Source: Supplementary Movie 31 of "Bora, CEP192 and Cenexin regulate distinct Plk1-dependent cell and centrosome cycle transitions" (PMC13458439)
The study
The authors deplete or inhibit the kinase Plk1, its upstream kinase Aurora A and several Plk1 cofactors in human non-transformed hTERT-RPE1 cells, and test what each does in the cell and centrosome cycles.

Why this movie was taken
It appears to belong to a set of three (control DMSO, Aurora A inhibitor, Plk1 inhibitor), of which this is probably the Plk1 inhibitor (BI2536); the order is inferred from the text. Cells were synchronised in G1 with the Cdk4/6 inhibitor palbociclib and filmed around S-phase entry. They carry endogenously tagged mRuby-PCNA, a replication marker: diffuse and low in the nucleus in G1, punctate at active replication forks in S phase, more uniform and brighter in G2. The methods also list dyes for DNA and microtubules; which colour shows what here is not stated. Single panel, one frame every 10 min, printed clock (read as h:min) from 03:00 to 11:50; its zero point is not stated, possibly release from the G1 block. Scale bar probably 5 µm, as in the related movies.

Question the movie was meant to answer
Does the nuclear PCNA pattern change under this treatment, and if so when and how?

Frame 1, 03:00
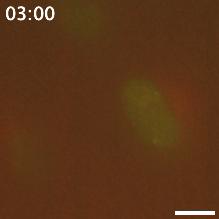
These are RPE1 cells, non-transformed human epithelial cells, carrying a tag on their own PCNA, the sliding clamp that holds DNA polymerases on their template. In G1 PCNA roams the nucleoplasm. Cyclin–CDK activity then drives the cell past Rb and fires origins, clamps are loaded onto DNA, and PCNA gathers into replication foci; after S phase it disperses again. Palbociclib blocks Cdk4/6, so the cells start from a shared G1 position. Plk1 is best known from other work for its roles in mitosis and centrosome maturation, so the experiment asks whether its activity also matters for S-phase entry, if this is indeed the BI2536 movie.

At 03:00 the best-seen cell has an intact, oval interphase nucleus with weak, nearly even signal and only a couple of faint specks. If that signal is PCNA, which its nuclear confinement suggests but a DNA dye would share, most of the clamp is unloaded and the cell is probably still in G1. The specks are too few to show active replication. A diffuse second signal beside the nucleus may be microtubules dense around the centrosome. Two neighbouring nuclei are much fainter, through lower PCNA or poorer focus, and cannot be staged.

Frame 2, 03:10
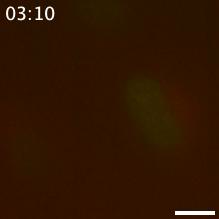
The best-seen cell stays in the same state over these ten minutes, with no sign that it has begun S phase. Its nucleus keeps its elongated oval outline, and the nuclear signal, presumably PCNA, is still spread almost evenly, as expected when most clamps are free in the nucleoplasm rather than loaded at forks. The whole field has darkened, cell-free background included, so the weaker nuclear signal does not report PCNA loss; PCNA is also known to be a stable protein, unlikely to fall this fast.

The couple of specks seen at 03:00 can no longer be made out. They may have been transient or out of focus, or simply lost in the dimmer image, but they have not multiplied as early replication foci would be expected to. Sparse foci could still be hidden, so G1 remains probable rather than proven. The second signal persists on the same side of the nucleus, consistent with a stable perinuclear structure, possibly centrosomal microtubules.

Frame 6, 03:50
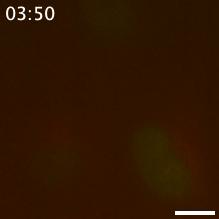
The best-seen cell is migrating while its nucleus stays in a G1-like state. Over forty minutes the nucleus travels a little more than one scale-bar length, with its longest step in the last ten minutes. The left-hand neighbour moves along a different path and the upper one barely shifts, so this is mostly cell movement rather than stage drift. RPE1 cells are known to be motile in interphase, with actomyosin and microtubule-linked forces carrying the nucleus along, so the movement by itself says nothing about cell-cycle stage.

The presumed PCNA signal remains nearly even. Faint mottling toward one end of the nucleus is no stronger than the image noise, so replication foci are not evident, though sparse ones could be missed. The second signal travels with the nucleus and keeps to the same flank, which supports a structure belonging to this cell, probably microtubules gathered around the centrosome. A weaker patch now appears beside the left-hand neighbour's nucleus, perhaps its equivalent coming into focus.

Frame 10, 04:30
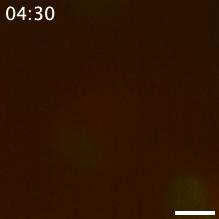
The three cells are migrating apart, and none of them shows that replication has started. The best-seen nucleus advances fairly steadily, about one and a half scale-bar lengths in forty minutes, and by 04:30 only its trailing end is still in view. The left-hand neighbour heads roughly toward where that cell had been, while the upper one, nearly still before, now leaves in the opposite direction. Such divergent paths again point to active motility rather than drift.

Each visible perinuclear patch keeps pace with its nucleus, the left-hand one on the side facing its direction of travel. This fits a centrosomal microtubule array, which in other migrating cells often lies ahead of the nucleus, but the label remains unconfirmed.

The presumed PCNA signal stays nearly even wherever it can be read, so G1 remains likely. The evidence is weakening, though: much of the best nucleus is out of view, and faint unevenness in the left-hand one is within image noise.

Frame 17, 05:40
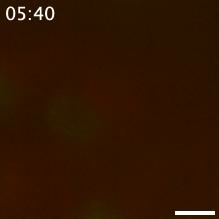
The left-hand cell is now the only one that can be followed throughout, and it slows down while its nucleus stays whole and in interphase. The nucleus moves about three-quarters of a scale-bar length in seventy minutes, most of it in the first half hour. The original best-seen cell has migrated out of view by about 05:00, so its replication state is lost. Two other nuclei come partly into view from 05:20 but show too little to stage.

The remaining nucleus stands out more clearly from 05:20, with faint granularity and a few weak specks at 05:40. PCNA could be accumulating, since E2F drives its gene as cells approach S phase, or beginning to gather at forks. Better focus would look the same, and the specks barely exceed noise, so late G1 or very early S are both possible.

The perinuclear patch keeps to one flank although the nucleus moves partly sideways to it, which weakens my suggestion that it leads migration; a centrosomal array remains plausible.

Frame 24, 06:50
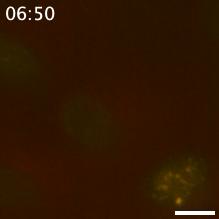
A cell well into S phase has migrated in from below: its nucleus carries many bright foci, the first pattern here that fits active replication. One spot is visible from 05:50 and many by 06:40, but the nucleus is only then coming fully into view, so S-phase entry was not witnessed. PCNA clamps gather like this at clusters of forks. The coarse, uneven spots fit mid to late S phase, when PCNA in other human cells moves from many small foci to larger sites around nucleoli and then to the nuclear periphery (PMC3447815).

The foci carry the nuclear and second signals about equally, whereas the diffuse nuclei carry almost only the nuclear one. Foci in this study's companion movies (29 and 30) do the same before dissolving into an even nucleus, so the shared signal is what PCNA foci look like here and does not point to vesicles. The brightest spot sits at the nuclear rim and could be a large late-replicating domain.

The cell followed since the start remains nearly diffuse. Its weak specks at 05:40 have not developed into clear foci, which weakens my suggestion of very early S phase. Neighbouring cells are now probably out of step despite the shared G1 block.

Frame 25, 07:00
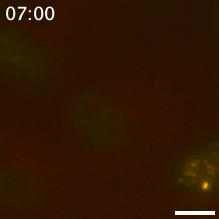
The cell with foci keeps migrating while its nucleus stays in mid to late S phase. It covers about three-quarters of a scale-bar length in ten minutes and is already partly out of view. The central nucleus shifts only about a quarter as much as the bar's length in a similar direction, so even if the stage drifted a little, most of this is motility.

The foci lie in two patches around a dimmer zone, possibly a nucleolus, which is where larger mid-S replication sites gather in other human cells (PMC3447815). The spot at the nuclear rim travels with the nucleus and roughly doubles in both signals, while the other foci do not brighten. Such a spot is probably a block of late-replicating heterochromatin filling with PCNA, helped by better focus. In this study's siControl S-phase movie a similar rim spot grows among the other foci and dissolves with them at the end of S phase. RPE1 cells are 46,XX, and their inactive X replicates late, often at the nuclear periphery (PMC3498190), so the inactive X is a good guess; no marker here identifies it.

The central nucleus remains diffuse and G1-like. The upper-left one shows a few weak specks, too few to stage.

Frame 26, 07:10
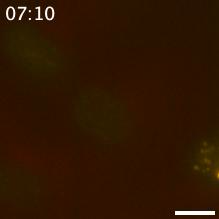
The cell with foci keeps migrating out of view while its nucleus stays punctate. It covers nearly half a scale-bar length, slower than in the previous ten minutes. The rim spot and a paler spot near it keep almost the same spacing as they move, so both travel with this nucleus.

The two coarse patches have given way to a smaller set of separate spots, and only some match earlier ones. Individual replication sites do not move in other human cells; older foci resolve while new ones form (PMC3447815), and separate spots with a bright rim domain are what a nucleus in later S phase would show. Nuclear tilt or a change in focal plane probably contributes, since ten minutes is short and part of the nucleus is out of view. The spots still carry both signals about equally, as this cell's foci have done so far.

The upper-left cell moves toward the nearly stationary central one, and its weak specks at 07:00 have not become foci. Both nuclei remain diffuse, so nothing here shows them entering S phase.

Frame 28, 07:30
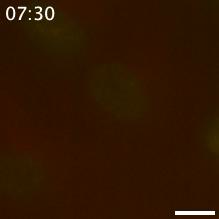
The cell with foci may be reaching the end of S phase as it leaves the view. At 07:20 its remaining foci are about a third as strong as at 07:10 while the nuclear haze persists, and only a diffuse edge with perhaps one faint speck remains at 07:30. PCNA unloading as the last forks finish would disperse the foci like this, and in this study's siControl movie the final dispersal takes only about twenty to thirty minutes. Too little of the nucleus is visible to exclude a focal shift, and the rim spot has probably left the view.

The central and upper-left nuclei both move about two-thirds of a scale-bar length along similar paths. The lower-left nucleus and its perinuclear patch also shift the same way, at least in part. Shared stage drift therefore probably adds to migration here, so this interval says little about motility.

Both nuclei remain intact and nearly diffuse. The upper-left one shows weak granularity and the central one a single faint speck; neither forms a replication pattern, so G1 remains probable.

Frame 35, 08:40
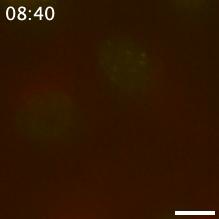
The central cell shows replication foci for the first time: its nucleus, nearly diffuse at 07:30, gains weak specks by 08:20 and several clearer foci by 08:30 that strengthen at 08:40. PCNA would make this pattern as clamps are held at active forks in an intact nucleus. With each step the spots carry more of the second signal too, as the earlier cell's foci did, which the diffuse haze does not; that favours true foci over noise or sharper haze.

Whether this is S-phase entry itself is less sure. The smallest early foci are hard to resolve at low resolution (PMC5464964), and the nuclear signal has been climbing slowly since about 05:00, roughly doubling by 08:20. Rising mRuby-PCNA marks S-phase onset in RPE1 cells (PMC5464964), though better focus or a DNA dye could also raise it. The brightest foci lie together toward one edge.

The lower-left cell moves fully into view, about one and a half scale-bar lengths overall, mostly before 08:00. Its nucleus stays nearly diffuse and G1-like, so a field-wide focus change alone explains the central foci less well, and the two cells appear out of step. Its perinuclear patch stays on the side facing travel, compatible with a centrosomal array. The upper-left nucleus shows a few specks around 07:50, then largely leaves before it can be staged.

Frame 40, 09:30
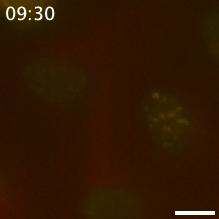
The central cell is now clearly in S phase: its nucleus goes from several foci to many, and their contrast grows in nearly every frame. They persist and spread through most of the nucleus, as expected if PCNA clamps are loaded at more and larger replication sites. The lower-left nucleus stays nearly diffuse, with a few rim specks from 09:00 to 09:20 that fade by 09:30, and a nucleus arriving from below is also even, so a field-wide focus change is unlikely.

The foci are coarse and carry both signals about equally, like those of the earlier cell, which supports a shared PCNA origin. Early S phase in other human cells shows many small foci, and larger ones mark mid S phase (PMC3447815). This nucleus may therefore be nearer mid S phase, with an earlier, finer pattern missed at this resolution.

The central cell travels almost two scale-bar lengths while the lower-left one moves nearly one in the opposite direction, so both are migrating. If the foci are forks, Plk1 inhibition, if this is that movie, has not prevented replication in this cell.

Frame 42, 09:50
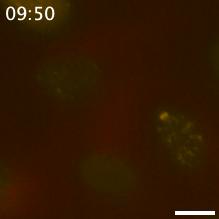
The central cell is probably moving from mid toward late S phase. At 09:40 its few coarse foci give way to many finer ones through most of the nucleus, and this holds at 09:50, while one spot at the nuclear edge brightens from frame to frame in both signals. If these are PCNA, replication has shifted to other sites. Late-S foci in other human cells are more numerous but smaller than the mid-S ones (PMC3447815), and in this study's siControl movie coarse foci likewise break into finer ones while a rim spot grows. Sharper focus could add to the finer look.

The edge spot resembles the earlier cell's rim spot. A large late-replicating domain, perhaps the inactive X, which replicates late and often lies at the periphery in RPE1 nuclei (PMC3498190), is more likely than a vesicle.

The cell first seen at lower left gains faint specks, the clearest near the nuclear edge at 09:40 and 09:50. They carry both signals but are only three or four, and its earlier specks faded, so S-phase entry is not established. The nucleus from below stays even. The three nuclei move in different directions, so migration continues.

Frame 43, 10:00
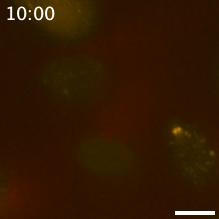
The central cell still looks to be in S phase, probably its later part: its nucleus keeps many fine, scattered foci as it migrates about half a scale-bar length. If these are PCNA, clamps remain loaded at many sites. The foci are as many as at 09:50 but weaker, while the rim spot brightens further in both signals. A focal shift could explain part of this, but so could fine sites finishing as a large late-replicating domain takes over.

The rim spot now looks two-lobed. The rim spot in this study's siControl movie is also two-lobed and belongs to the PCNA pattern, so a block of late-replicating heterochromatin explains it better than vesicles or a centrosome pair. A second edge spot keeps its place relative to the nucleus.

The left-hand cell's clearest speck also travels with its nucleus, so it belongs to that cell; about six specks are now present, only slightly more than before. The lower nucleus stays even and G1-like while moving nearly half a bar length the opposite way. A cell bright in both signals enters from above. That brightness fits S or G2 better than G1, but it is too blurred to stage.

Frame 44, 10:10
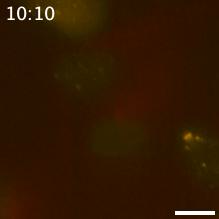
The central cell now shows a pattern typical of late S phase: most of its fine foci have faded, while a few bright spots remain, including one inside the nucleus and two beside the two-lobed rim spot. In the part of the nucleus still in view, about five foci remain of roughly twelve. Loaded PCNA would thin out like this as most forks finish and late-replicating blocks persist; the siControl nucleus in this study loses its finer foci within tens of minutes and keeps bright edge spots almost to the end. A shift of focal plane or nuclear tilt may exaggerate the speed, and part of the nucleus has left the view, so late S phase is likely rather than proven.

The left-hand nucleus carries about six faint specks, and its clearest one again moves with it. This is no clear replication pattern yet. The lower nucleus remains even and G1-like.

All the nuclei share a similar sideways shift, so stage drift probably contributes. The lower cell also moves about half a scale-bar length in its own direction, with its perinuclear patch ahead, compatible with active migration and a leading centrosomal array.

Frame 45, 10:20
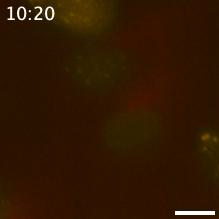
The left-hand cell continues a gradual gain of small foci that suggests it is in S phase. Its nucleus has gone from three or four specks at 09:50 to about six from 10:00, and they now lie scattered through most of its area, as PCNA clamps at dispersed forks would. This step adds no clear increase, and the brightest speck is weaker than at 10:10. Two of the 10:10 specks keep their places relative to each other as the nucleus moves, so at least these are real structures in this cell. All remain weak, so slightly sharper focus is a serious alternative and persistence must decide. The lower nucleus stays even and G1-like, with its perinuclear patch still ahead.

The departing cell keeps its few bright spots and little else, as late S phase would show. Its two-lobed rim spot dims, and the two spots beside it keep their spacing, so all three move together with the nucleus; the interior spot has probably left the view.

All the nuclei again shift the same way but by different amounts, consistent with stage drift plus migration. The upper cell begins to show granules in both signals, as the other cells' foci do, so it may be replicating too, although it is blurred.

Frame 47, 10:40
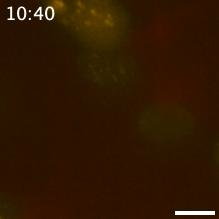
The upper cell now shows a replication-like pattern as it moves in close to the left-hand nucleus: coarse, bright spots come up in it by 10:30 and strengthen at 10:40. They carry both signals equally, as the other cells' foci do, and lie within a nucleus that is itself bright in both. Large PCNA sites of mid to late S phase fit this better than vesicles, though the cell was blurred before and better focus may have revealed spots already there.

The left-hand cell also looks more likely to be in S phase. Its small specks have passed a first test of persistence: several remain through 10:40, including a pair on one side of the nucleus that moves with it, and finer granules appear on the opposite side. They are still faint and only slightly more numerous, seven or eight against six, so its stage within S phase cannot be read.

The lower nucleus stays even and G1-like while it travels most of a scale-bar length, faster after 10:30, when the left-hand nucleus hardly moves; that later part is therefore mainly migration. Its perinuclear patch fades and lies beside the path rather than ahead, which weakens my leading-array reading. The departing cell has almost left, so its S phase cannot be followed to the end.

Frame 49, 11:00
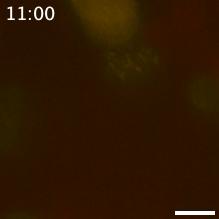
The upper cell may be leaving S phase. Its coarse spots dim by 10:50 and are gone by 11:00, while the nuclear haze around them stays equally bright in both signals. PCNA unloading at the end of S phase leaves just such an even, bright nucleus, and in this study's companion movie 30 foci dissolve into one within about twenty minutes. The left-hand cell, lying just below, becomes sharper meanwhile, so the focus was not lost everywhere. The upper cell is blurred and may lie at another height, however, so a local focal shift remains possible.

The left-hand cell becomes a stronger case for S phase: its nucleus changes from scattered faint specks to a denser, clearer set of small foci over much of its area by 11:00. If these are PCNA, more replication sites are holding loaded clamps. The foci are weak and few can be matched between frames, but they carry both signals as the other cells' foci do.

The lower nucleus stays even and G1-like while travelling nearly one and a half scale-bar lengths, at a steady pace, to the edge of view. The left-hand nucleus moves mainly after 10:50, so shared drift cannot explain both. A blurred, even nucleus entering at the left cannot be staged.

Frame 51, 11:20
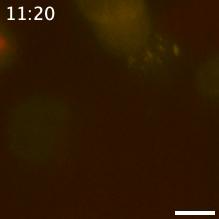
The left-hand cell, still beside the upper one, probably progresses through S phase. Its many small foci sharpen at 11:10, as loaded PCNA clamps would, then become fewer, coarser spots by 11:20. At the same time a spot at the far nuclear edge, first distinct at 11:10, brightens in both signals and moves with the nucleus. The other cells acquired such a rim spot while carrying many foci, so a large late-replicating domain is the likeliest reading, and mid to late S phase fits this cell better than early.

The other foci gather on the side toward the upper cell and leave the opposite part of the nucleus hazy and almost empty. Nuclear tilt could cause that, and spots of the overlapping upper cell could add to it.

The nucleus entering at the left migrates nearly a scale-bar length and stays even, compatible with G1 but too blurred to stage. A cell with a compact, strong second signal begins to enter above it; too little is visible to tell microtubules from debris or autofluorescence.

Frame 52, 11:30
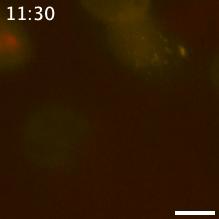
The left-hand cell stays in its S-phase pattern. Its few coarse spots at 11:20 become smaller foci scattered more widely by 11:30, including a few in the part that was hazy and almost empty. PCNA clamps at dispersed replication sites would look like this, but forks are unlikely to reorganise so far in ten minutes, so nuclear tilt or a focal shift explains much of the change. The blurred upper cell now overlaps this nucleus more, so some foci could belong to that cell. The far-edge spot moves with the nucleus and brightens further in both signals, as expected of a late-replicating domain filling with clamps.

The left-side nucleus travels nearly half a scale-bar length and remains even, compatible with G1. All cells share some sideways movement, so drift probably contributes. The cell entering above it shows its compact second signal inside a hazy nuclear-signal halo. That makes debris alone less likely, but a dense microtubule array, a rounded cell or autofluorescence all remain possible.

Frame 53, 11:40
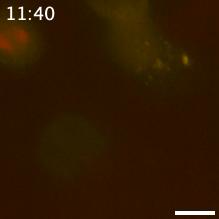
The left-hand cell keeps its probable mid-to-late S-phase pattern: several foci hold their relative positions from 11:30 to 11:40, including the brightest central group and the lower pair, as the nucleus shifts slightly. Loaded PCNA clamps at lasting replication sites would do this, and it is better persistence than the previous intervals offered. The foci hardly multiply but gain contrast, and the blurred upper cell still overlaps them, so some could belong to it. The far-edge spot brightens again, in both signals about equally, which keeps a late-replicating domain, possibly the inactive X, ahead of a vesicle as its explanation.

The upper-left cell moves farther in, showing two patches of second signal inside its nuclear-signal haze. The second patch probably just entered view, because the first keeps its distance from the haze edge. Two spindle poles in a rounded mitotic cell are a possibility; autofluorescent debris is another.

The even nucleus below migrates nearly half a scale-bar length and remains G1-like.

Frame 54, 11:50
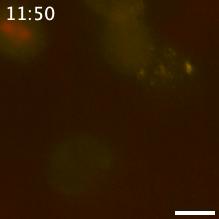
The left-hand cell ends the movie with its best support for ongoing replication. As the blurred upper cell pulls partly off its nucleus, the foci stay behind in the uncovered part, so spots of that cell explain them less well. Several move with the nucleus and roughly keep their spacing, and fine granules appear between them, as PCNA clamps at dispersed replication sites would. The far-edge spot stays bright in both signals. Many foci with a bright rim spot fit mid to late S phase, and this cell's S phase is not seen to finish.

The upper-left cell's two patches now lie along a differently tilted line. A rocking spindle could do this, but Plk1 inhibition usually gives monopolar spindles, so debris, or a different treatment, must be considered.

The even nucleus travels just over half a scale-bar length and remains G1-like. If this is the Plk1-inhibitor movie, PCNA probably still gathers at forks, and reaches later S-phase patterns, in some cells; without a confirmed control, a delay cannot be judged.

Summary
PCNA is the sliding clamp that holds polymerases on DNA. It roams the nucleus in G1 and gathers into foci once origins fire. These RPE1 cells were held in G1 by Cdk4/6 inhibition, so regained cyclin–CDK activity should carry them into S phase. Foci here carry both signals, as in the study's companion movies, so they are read as PCNA; the diffuse nuclear haze could include a DNA dye.

From 03:00 to about 05:40 every readable nucleus stays nearly diffuse and G1-like while cells migrate through the view. By 06:40–06:50 an already speckled nucleus in mid to late S phase comes fully into view; its foci fade at 07:20–07:30 as it leaves. The central cell, diffuse at 07:30, gains foci from 08:20 and many coarse ones by 09:30. Finer ones with a growing rim spot follow at 09:40–10:00, and only a few bright spots remain at 10:10, a sequence that fits mid to late S phase. A second cell gains small foci gradually from 09:40, clearly by 11:00, and a bright rim spot from 11:10. An upper cell shows coarse foci at 10:30–10:40 that dissolve by 11:00 into an even, bright nucleus, possibly S to G2. Other nuclei remain even.

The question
The movie answers partly. The nuclear pattern does change: the central nucleus goes from diffuse at 07:30 to many foci at 09:30 and a late-S-like pattern at 10:10. The second cell follows a similar course from 09:40 to 11:50, and the upper cell's foci disperse between 10:40 and 11:00. The nuclei arriving later, at 09:30–10:40 and at 11:50, remain even and G1-like. Exact S-phase entry was not caught: small early foci are hard to resolve at low resolution (PMC5464964), and the central nucleus had been brightening since about 05:00. If this is the Plk1-inhibitor movie, inhibition probably blocked neither replication nor progress to late-S patterns in every cell. Focal shifts and cells leaving view limit certainty. Foci appear by 03:50 in movie 29, the presumed control, and at 05:50 here, but with so few cells, unconfirmed treatments and an unknown clock zero this does not show a delay.

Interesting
First, cells seem out of step despite a shared G1 block: a speckled nucleus lies near diffuse ones at 06:50 and 09:30. Cells may differ in the time they need to pass Rb, or some may have escaped the block. I am moderately sure of the difference. Tracking a CDK2 reporter with PCNA, plus an EdU pulse, in many cells would test it.

Second, bright rim spots accompany three speckled nuclei (06:50, 09:50, 11:50) and grow while the other foci are many. The siControl S-phase movie shows the same two-lobed rim spot, which dissolves with the last foci. RPE1 cells are 46,XX, and their inactive X replicates late, often at the nuclear periphery (PMC3498190), so it is a likely identity. I am fairly confident that these are replication sites, less so that they are the inactive X. XIST or H3K27me3 labelling with PCNA and EdU would decide.

Third, the late upper-left cell has two patches of second signal inside a nuclear-signal haze (11:40–11:50). A two-poled spindle would be unexpected under full Plk1 inhibition; debris is possible. My confidence is low. Phospho-histone H3, tubulin and pericentrin staining, with a check of inhibitor activity, would test it.

